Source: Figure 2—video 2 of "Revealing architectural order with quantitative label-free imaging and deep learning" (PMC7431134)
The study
The authors build a transmitted-light microscopy method (QLIPP) that takes Z-stacks under five polarization states of light and computes from them the density and the anisotropy (molecular alignment) of unlabeled cells and tissue slices. They also train neural networks to predict fluorescence images from such data.

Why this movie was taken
It shows the method on live human bone osteosarcoma (U2OS) cells, including a dividing one, with no dye or fluorescent tag and no treatment. Left panel, phase: grey level reports local optical density, brighter meaning denser than the surroundings. Right panel, retardance + orientation: brightness reports retardance (strength of anisotropy) and hue reports the slow-axis orientation in the focal plane; short line marks are overlaid, but their exact convention is not stated for this movie. Objective 63× 1.47 NA oil. The printed clock runs from 0.00 to 36.75 min, about 15 s per distinct frame judging by the frame count. Scale bars 10 µm.

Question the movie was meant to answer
Which structures in a live dividing cell can be told apart by density and by anisotropy without labels, and how do they change over time?

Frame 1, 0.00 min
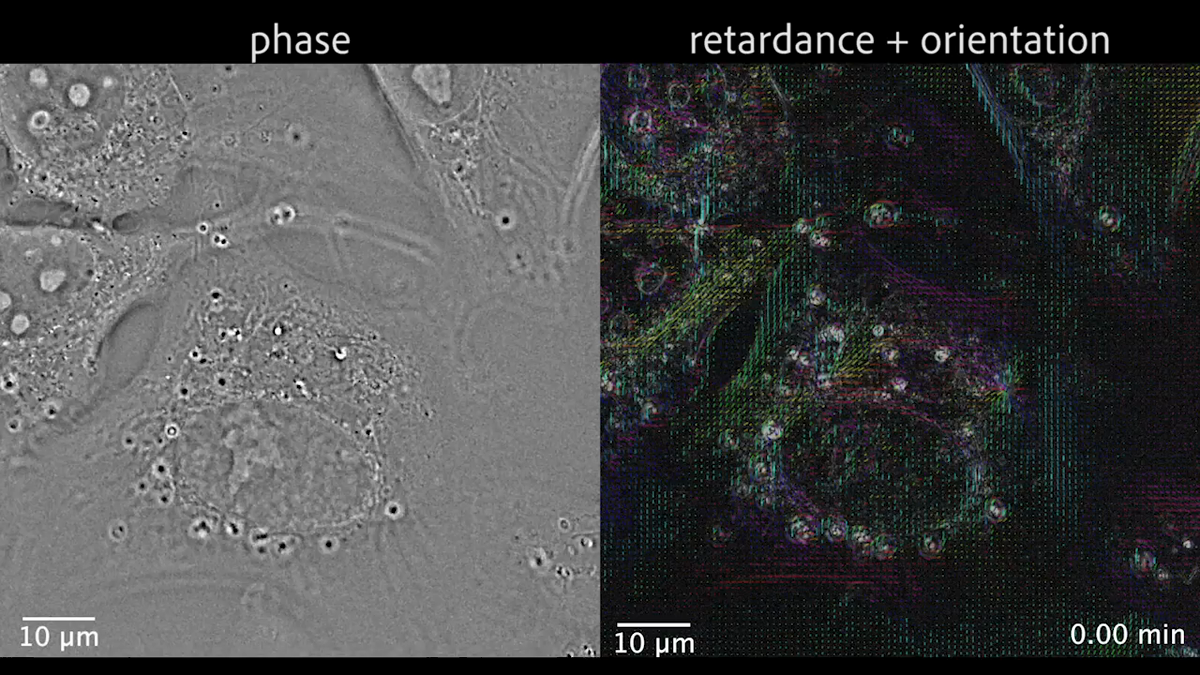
These are flat, adherent U2OS cells, and the central one is probably in prophase. Its nucleus, about 30 µm long, holds one dense, irregular body roughly 12 µm long, most likely a nucleolus losing its form: it is fainter and more ragged than the compact nucleoli of the neighbours, which look like interphase. In other vertebrate cells, nucleolar processing factors leave the chromatin early in prophase (PMC8823707). The rest of the nucleus is only faintly mottled, so condensing chromosomes are not yet resolved. A granular rim bounds the nucleus, so the envelope appears largely intact. Two small fans of aligned material lie beyond its upper edge, about 25 µm apart, probably asters at separated centrosomes; no spindle joins them.

Density and anisotropy separate the other parts. Nucleoli and the round granules around the nucleus, probably lipid droplets or other vesicles, stand out by density; the granules also show retardance, part of which may come from their sharp edges. Aligned bands crossing the cytoplasm and cell margins are nearly absent from phase but clear in retardance, and are most likely actin stress fibres.

In mitosis, human cells normally condense their chromosomes, dismantle the envelope and build a spindle of parallel microtubules, which is birefringent. The movie tests whether chromosomes can be followed by density, and spindle and cytoskeleton by anisotropy, without labels.

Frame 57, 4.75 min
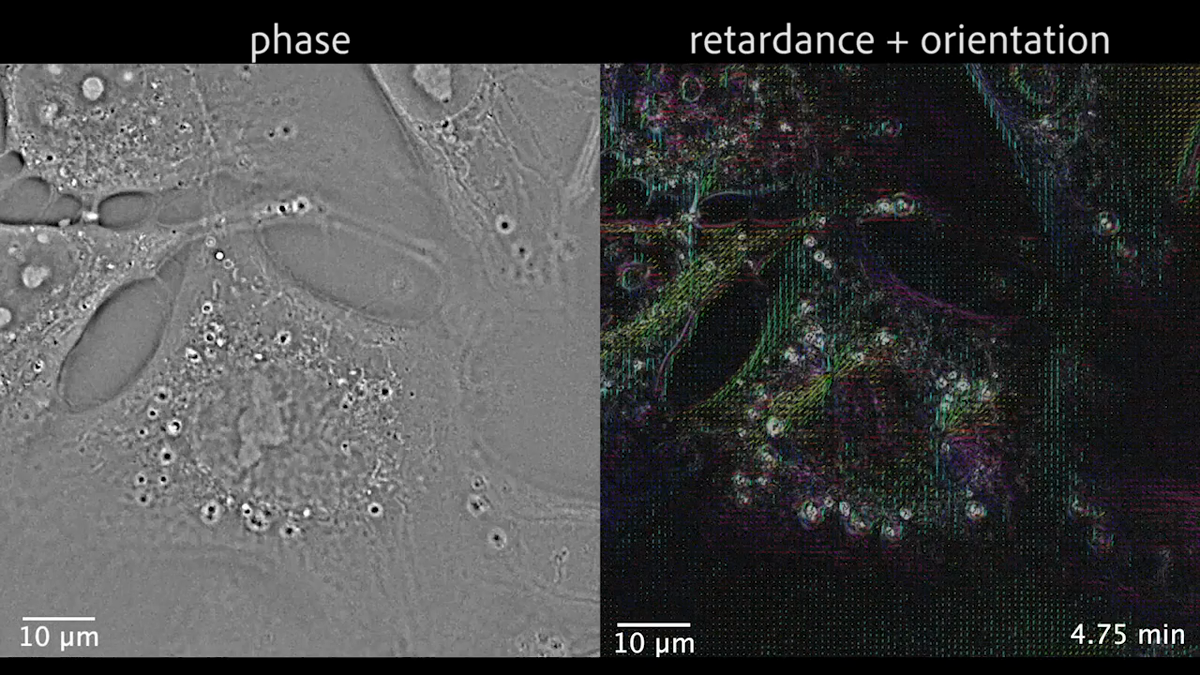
The central cell is passing from prophase into prometaphase as its nuclear envelope opens. The rim is continuous at 2 min, wavy and broken by about 3 min, and no longer a closed line by 4 min. The granular cytoplasm still mostly borders the former nuclear area rather than filling it. The dense irregular body stays in one piece and becomes smoother, so it is most likely the nucleolus, not yet dispersed, rather than gathered chromosomes. Around it the nuclear interior grows coarser after 2 min, which fits chromosomes condensing in place.

The two asters grow and close on the nucleus. The right one sweeps about 8 µm along the nuclear edge, mostly between 1.0 and 2.5 min, so the poles go from about 25 to 17–18 µm apart, on opposite sides. They sharpen before the rim breaks, as expected if centrosomes gain microtubule-nucleating activity in prophase; phase barely shows them. Motors on the envelope or cortex could move the pole, but none is visible here. No continuous spindle joins them yet; envelope loss should let their microtubules reach the chromosomes.

The cell margin draws inward, opening wider gaps beside it, probably through early mitotic rounding, though taut edges and fibres still anchor it.

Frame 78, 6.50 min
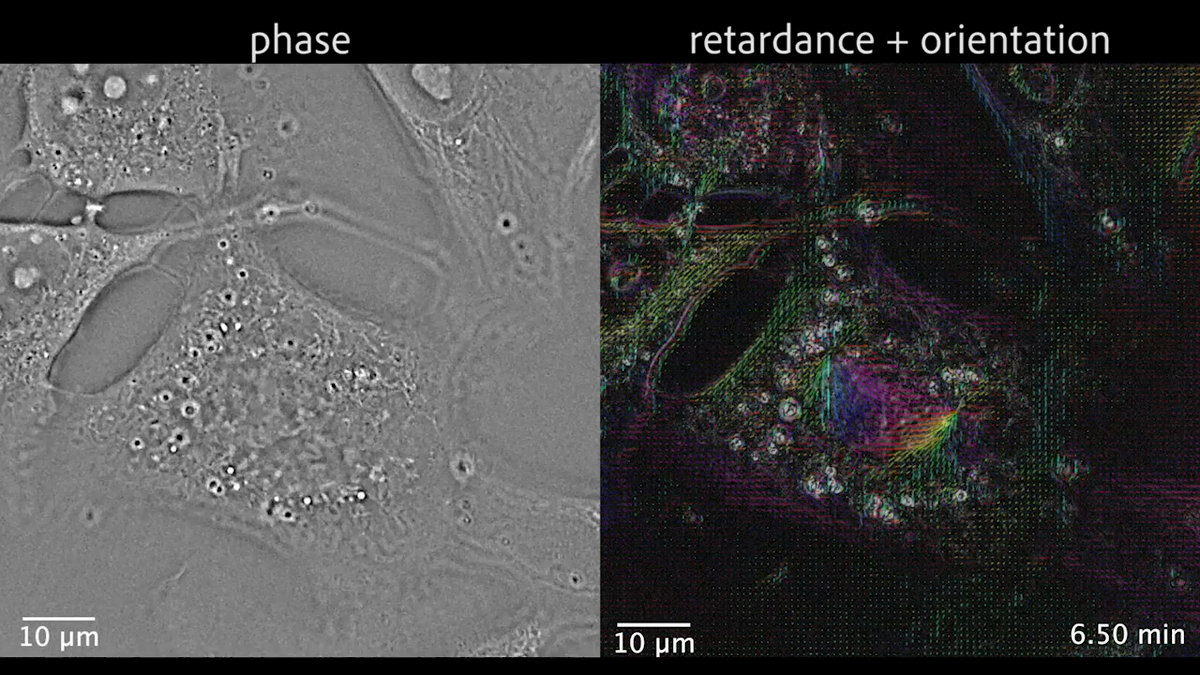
The cell builds a bipolar spindle in under two minutes and is now in prometaphase. With the envelope open, microtubules probably grow into the former nuclear space and are captured by kinetochores or bundled with microtubules from the opposite pole. Retardance between the poles is faint until 5.5 min, clear at 5.75 min and strong by 6.25 min. Its orientation fans out from each pole and turns along the pole-to-pole axis in the middle, as expected for a spindle. The outward aster at the left pole weakens meanwhile, suggesting microtubules shift from asters into the spindle. The poles are about 19 µm apart.

The focal plane changes between 5.5 and 5.75 min, when the neighbours' structures also change abruptly. The sudden appearance of the spindle and a small jump in pole position at that moment are therefore partly a new section, but the rise after 5.75 min is real growth or bundling.

The nucleolus finally disperses. It is still one smooth dense patch at 5.5 min, fades through 5.75–6.25 min and is gone by about 6.5 min, while separate chromosome rods become visible across the area, without a plate. Vesicles remain mostly outside the spindle, which phase barely reveals.

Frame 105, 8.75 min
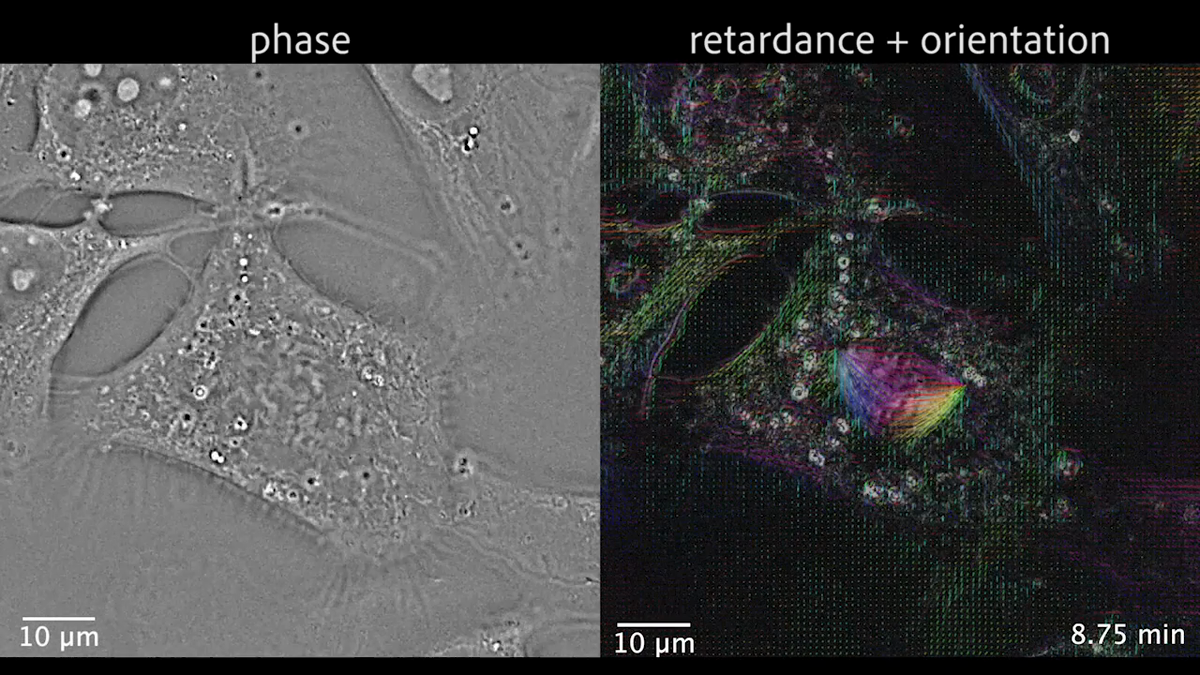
The spindle is maturing while the chromosomes remain unaligned, so the cell is still in prometaphase. Retardance rises steadily through the spindle, and its two fans sharpen into continuous fibres converging on focused poles, consistent with more microtubules being bundled in parallel, including fibres attaching to kinetochores. The poles move slightly closer, to about 17 µm, and their axis turns by several degrees, mostly after 7.5 min, possibly through astral pulling or chromosome forces. In phase, the chromosomes now resolve as short, worm-like dense rods scattered across the spindle region, without a plate. Vesicles stay outside, as expected if the dense microtubule array excludes them.

The cell also continues to round up. From about 7.5 min its lower margin becomes a sharp edge bordered by fine projecting threads, probably retraction fibres that keep it anchored to old adhesions. The aligned bands along this margin fade, suggesting stress fibre disassembly, although a focus shift could contribute to both the sharper edge and the fading.

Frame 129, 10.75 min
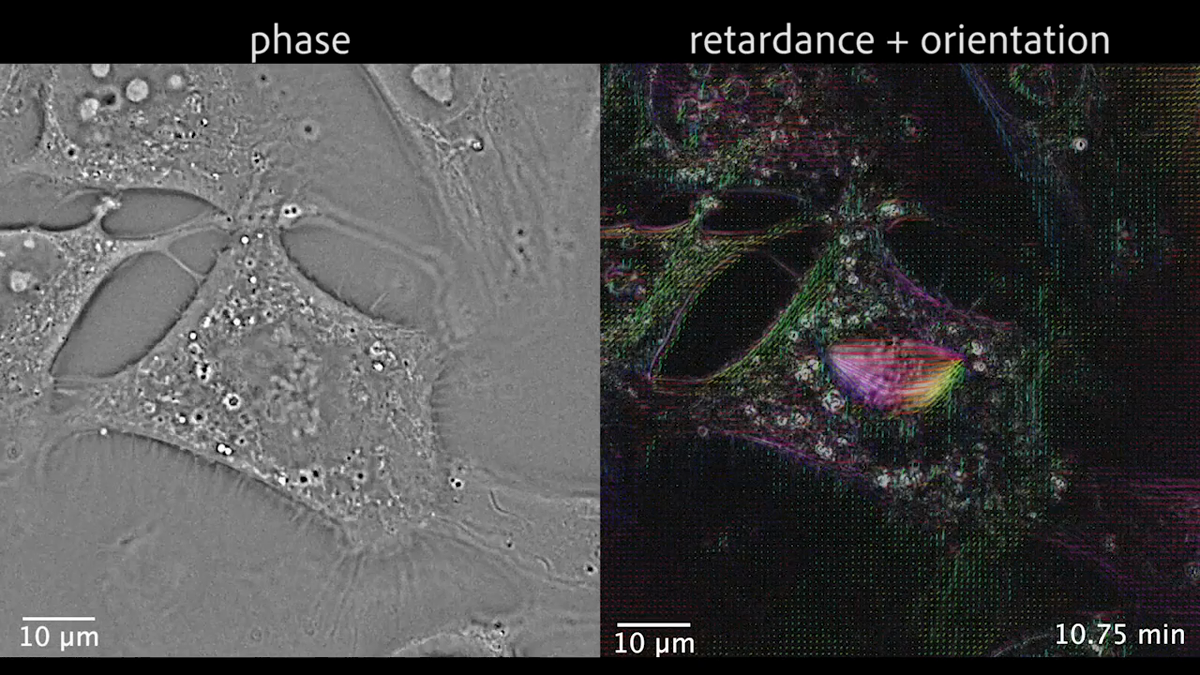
The chromosomes are now congressing, so the cell is in late prometaphase. In phase, the dense rods that were spread across the spindle gather into a loose band midway between the poles and roughly across their axis, leaving smoother zones toward each pole. This fits attachment of sister kinetochores to opposite poles, with microtubule forces and chromosome motors moving them to the equator. The band is still ragged, not a finished metaphase plate.

The spindle becomes more ordered with little change in length: the poles stay about 18 µm apart while fibres on the upper side become straighter and more continuous, consistent with growing kinetochore and bridging bundles. Its axis turns by roughly 8–10°, mostly between 9.25 and 9.75 min, perhaps through cortical dynein pulling on astral microtubules.

Fine threads now also border the right margin, supporting continued retraction. Aligned bands remain along the upper and lower margins, so the earlier fading was probably at least partly focus, not wholesale stress-fibre loss.

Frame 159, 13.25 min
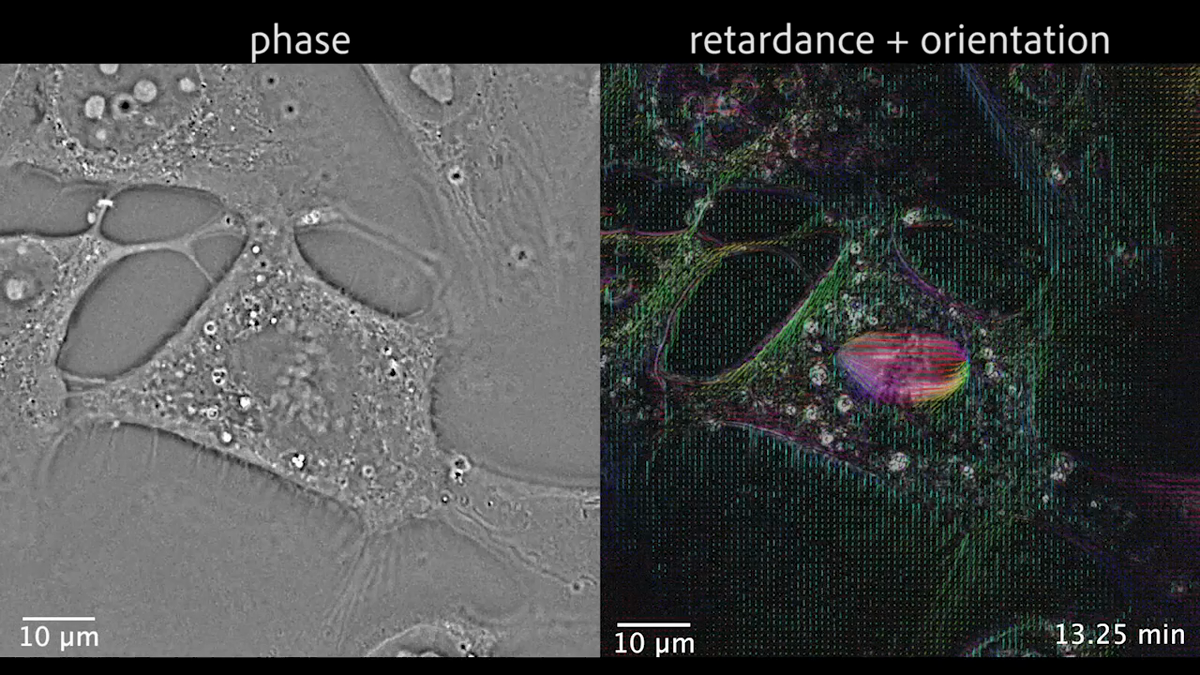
The spindle is becoming more symmetrical while the chromosomes are still aligning, so the cell remains in late prometaphase. Its poles stay about 18–19 µm apart, but its half-moon outline, flat above and bulging below, fills out into a more even ellipse. Steeply slanted fibres near the right pole occupy less of the spindle, and more of its body follows the pole-to-pole axis. The change is gradual from about 11.5 min, while the neighbours' nucleoli stay equally sharp, so it is probably not just a different focal section. Bundling and balanced kinetochore pulling could produce it; so could the spindle rolling or tilting about its own axis, which one section cannot exclude.

The chromosomes still form a ragged band of dense pieces across the middle, with no compact plate and no separation. Congression is therefore incomplete, and some chromosomes may still lack balanced attachments to both poles.

The aligned fibres along the upper-left margin persist, and the cell stays spread and anchored. The uniform anisotropy over cell-free areas at 13.25 min is a momentary background change, not new cytoskeleton.

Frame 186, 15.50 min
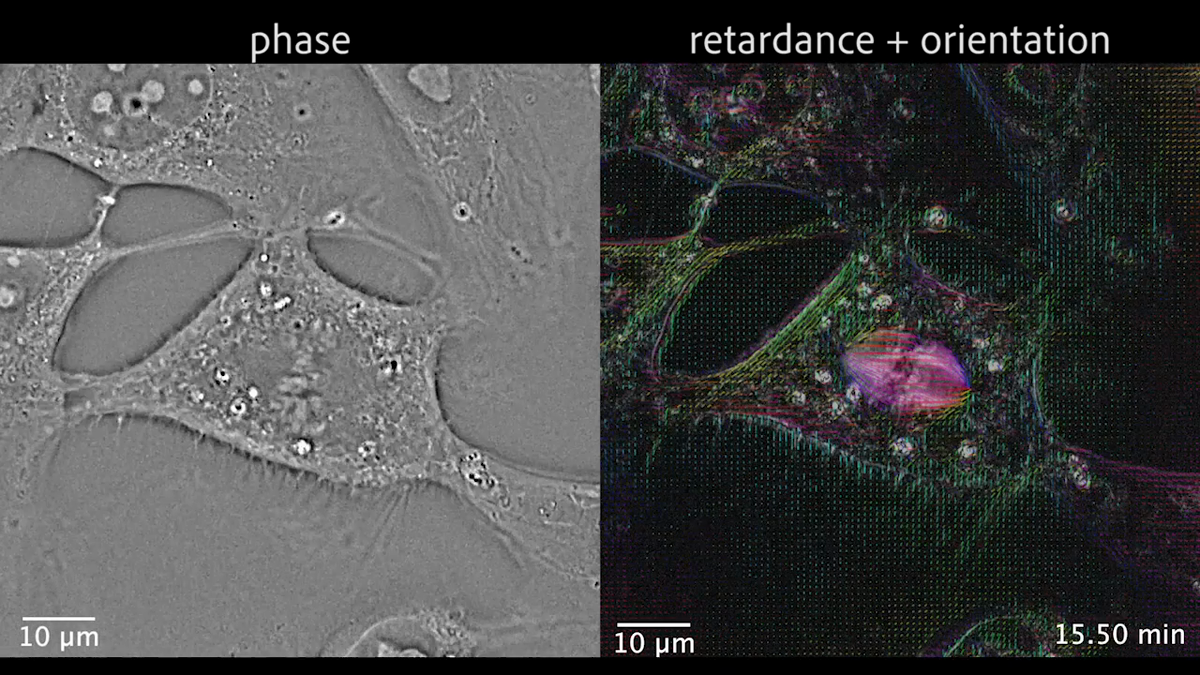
The chromosomes are closing into a metaphase plate, so the cell is probably at the prometaphase-metaphase transition. Their dense pieces narrow into a band across the spindle equator, though its edges stay ragged and no sister chromatids separate. A low-retardance stripe now cuts the spindle at the same place, clear from about 14.25 min. Kinetochore fibres normally end at the chromosomes, and chromatin shows little common alignment, so this is probably the plate interrupting the aligned microtubules.

The spindle keeps its pole-to-pole length, about 18–18.5 µm, and becomes somewhat wider, as expected if pulling on paired kinetochores and pushing between the poles are near balance; the section viewed may affect the width. Its axis turns about 10°, mostly between 14.0 and 15.0 min, again possibly through cortical pulling on astral microtubules.

The lower-right margin draws inward, mostly after 14 min, leaving threads that are probably retraction fibres. Rounding thus continues, while the aligned upper-left fibres persist, likely keeping the cell anchored there.

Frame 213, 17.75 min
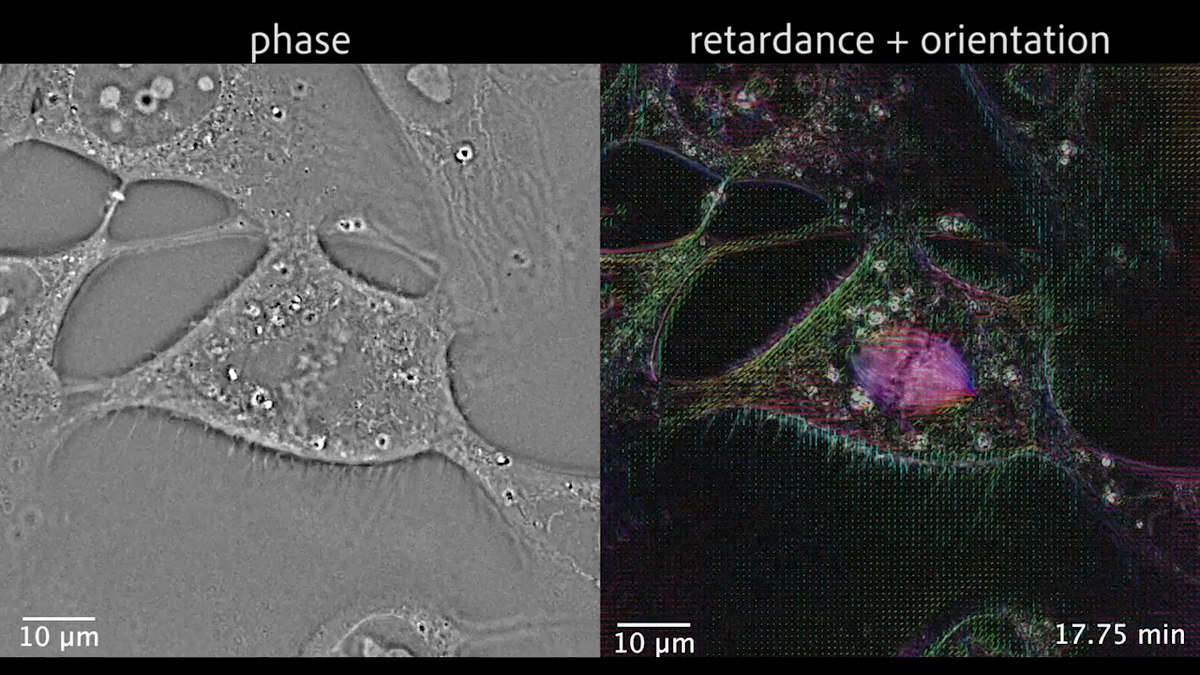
The cell appears held near the prometaphase–metaphase transition, its chromosomes aligned at the equator but not separating. The low-retardance stripe lengthens into a slanted band across most of the spindle's width by about 16.5–17 min, then looks more broken by 17.75 min. In phase, the chromosome band also tilts and remains a ragged row of dense pieces. The changing outline probably reflects chromosomes oscillating on kinetochore fibres plus a slightly different focal section, so the plate may not yet be tight.

The spindle keeps its length (about 17 µm) and axis, with the right pole still sharply focused, suggesting that pulling and pushing forces are close to balanced. In other human cells, unattached kinetochores sustain the spindle checkpoint and delay anaphase; that could explain the wait, but checkpoint activity is not visible here.

The lower margin retracts by roughly 2–3 µm on its right side, becoming a smooth, sharp edge still fringed by fine threads, probably retraction fibres. The aligned upper-left fibres persist, so rounding remains uneven.

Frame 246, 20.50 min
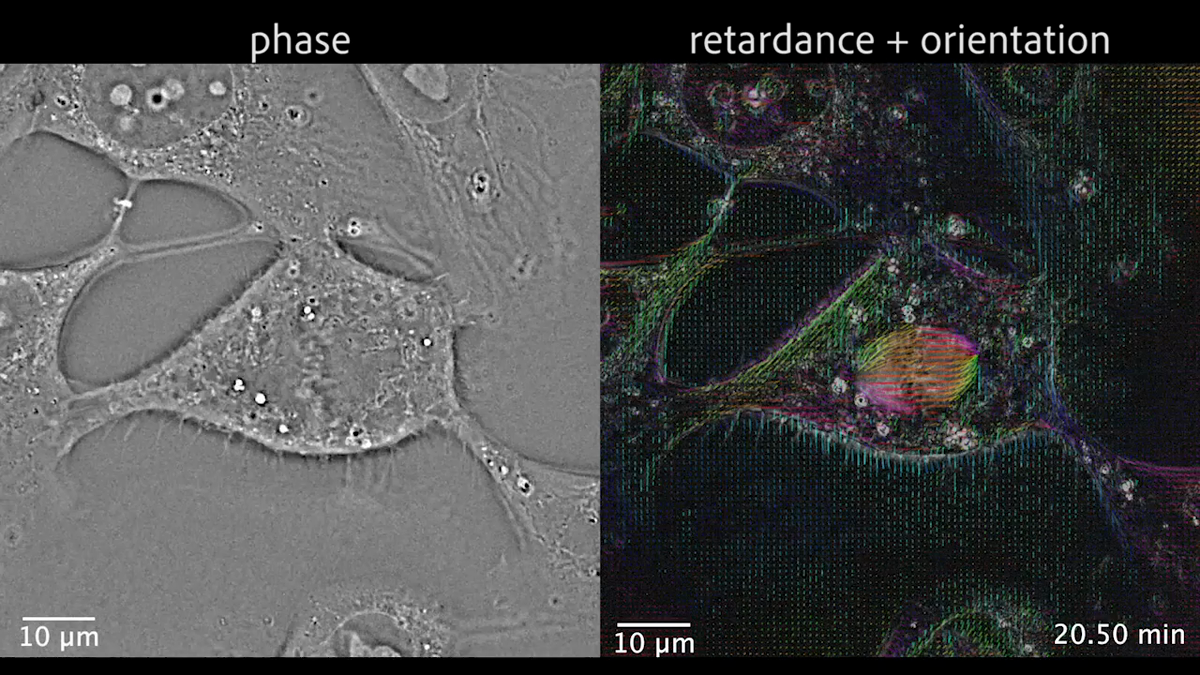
The cell is turning its whole spindle while the chromosomes stay at the equator, so it remains near metaphase and anaphase has not begun. The right pole swings up, away from the lower margin, as the left pole dips. The axis rotates roughly 25–30°, slowly until about 19.5 min and then quickly by 20.0 min. The fibre orientation and the chromosome row turn with it, the row now standing nearly upright, which argues for real rotation over a focus effect. Pole-to-pole length changes little, at about 17 µm, so the spindle moves as a coherent, force-balanced structure.

In other human cells, cortical dynein pulls on astral microtubules. Its positional cues have been attributed to retraction fibres, although work in HeLa cells argues that spindle and chromosome signals can pattern the cortex without them (PMC7521479). Such pulling could drive this turn, though neither motors nor pulling asters are resolved here.

The low-retardance stripe is clearest near 19–19.5 min, then mottled, so the plate is still uneven or seen in a different section. Threads along the lower margin and the upper-left aligned fibres persist, keeping the cell anchored.

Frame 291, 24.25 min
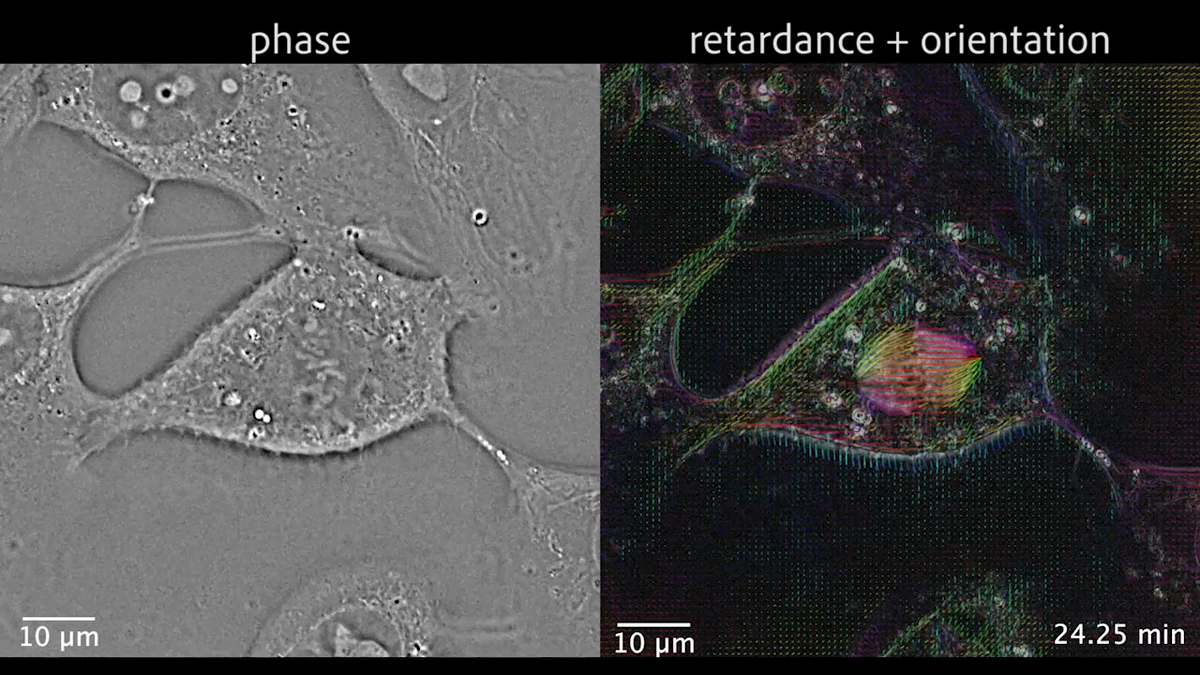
The cell is still in late prometaphase or metaphase, its spindle rocking in place while the chromosomes remain at the equator. The earlier turn continues slightly, with the right pole riding highest near 21.75 min, then partly reverses: by 24.25 min that pole has dipped and fibre orientations are more evenly split about the middle, implying roughly 10° of return. Pole-to-pole length stays about 17 µm. Opposing cortical pulls on astral microtubules could produce this rocking, although a changing focal section may contribute to the orientation shift.

The low-retardance stripe becomes more distinct from about 23 min, and phase again resolves short chromosome rods in an upright, ragged row there. This supports chromosomes interrupting the aligned microtubules, but without a tight plate or separating sisters.

The left attachment and right margin shift inward by about 1–2 µm. The upper-left edge straightens and short threads show along it, probably retraction fibres, so rounding now involves this anchored side while its aligned fibres persist.

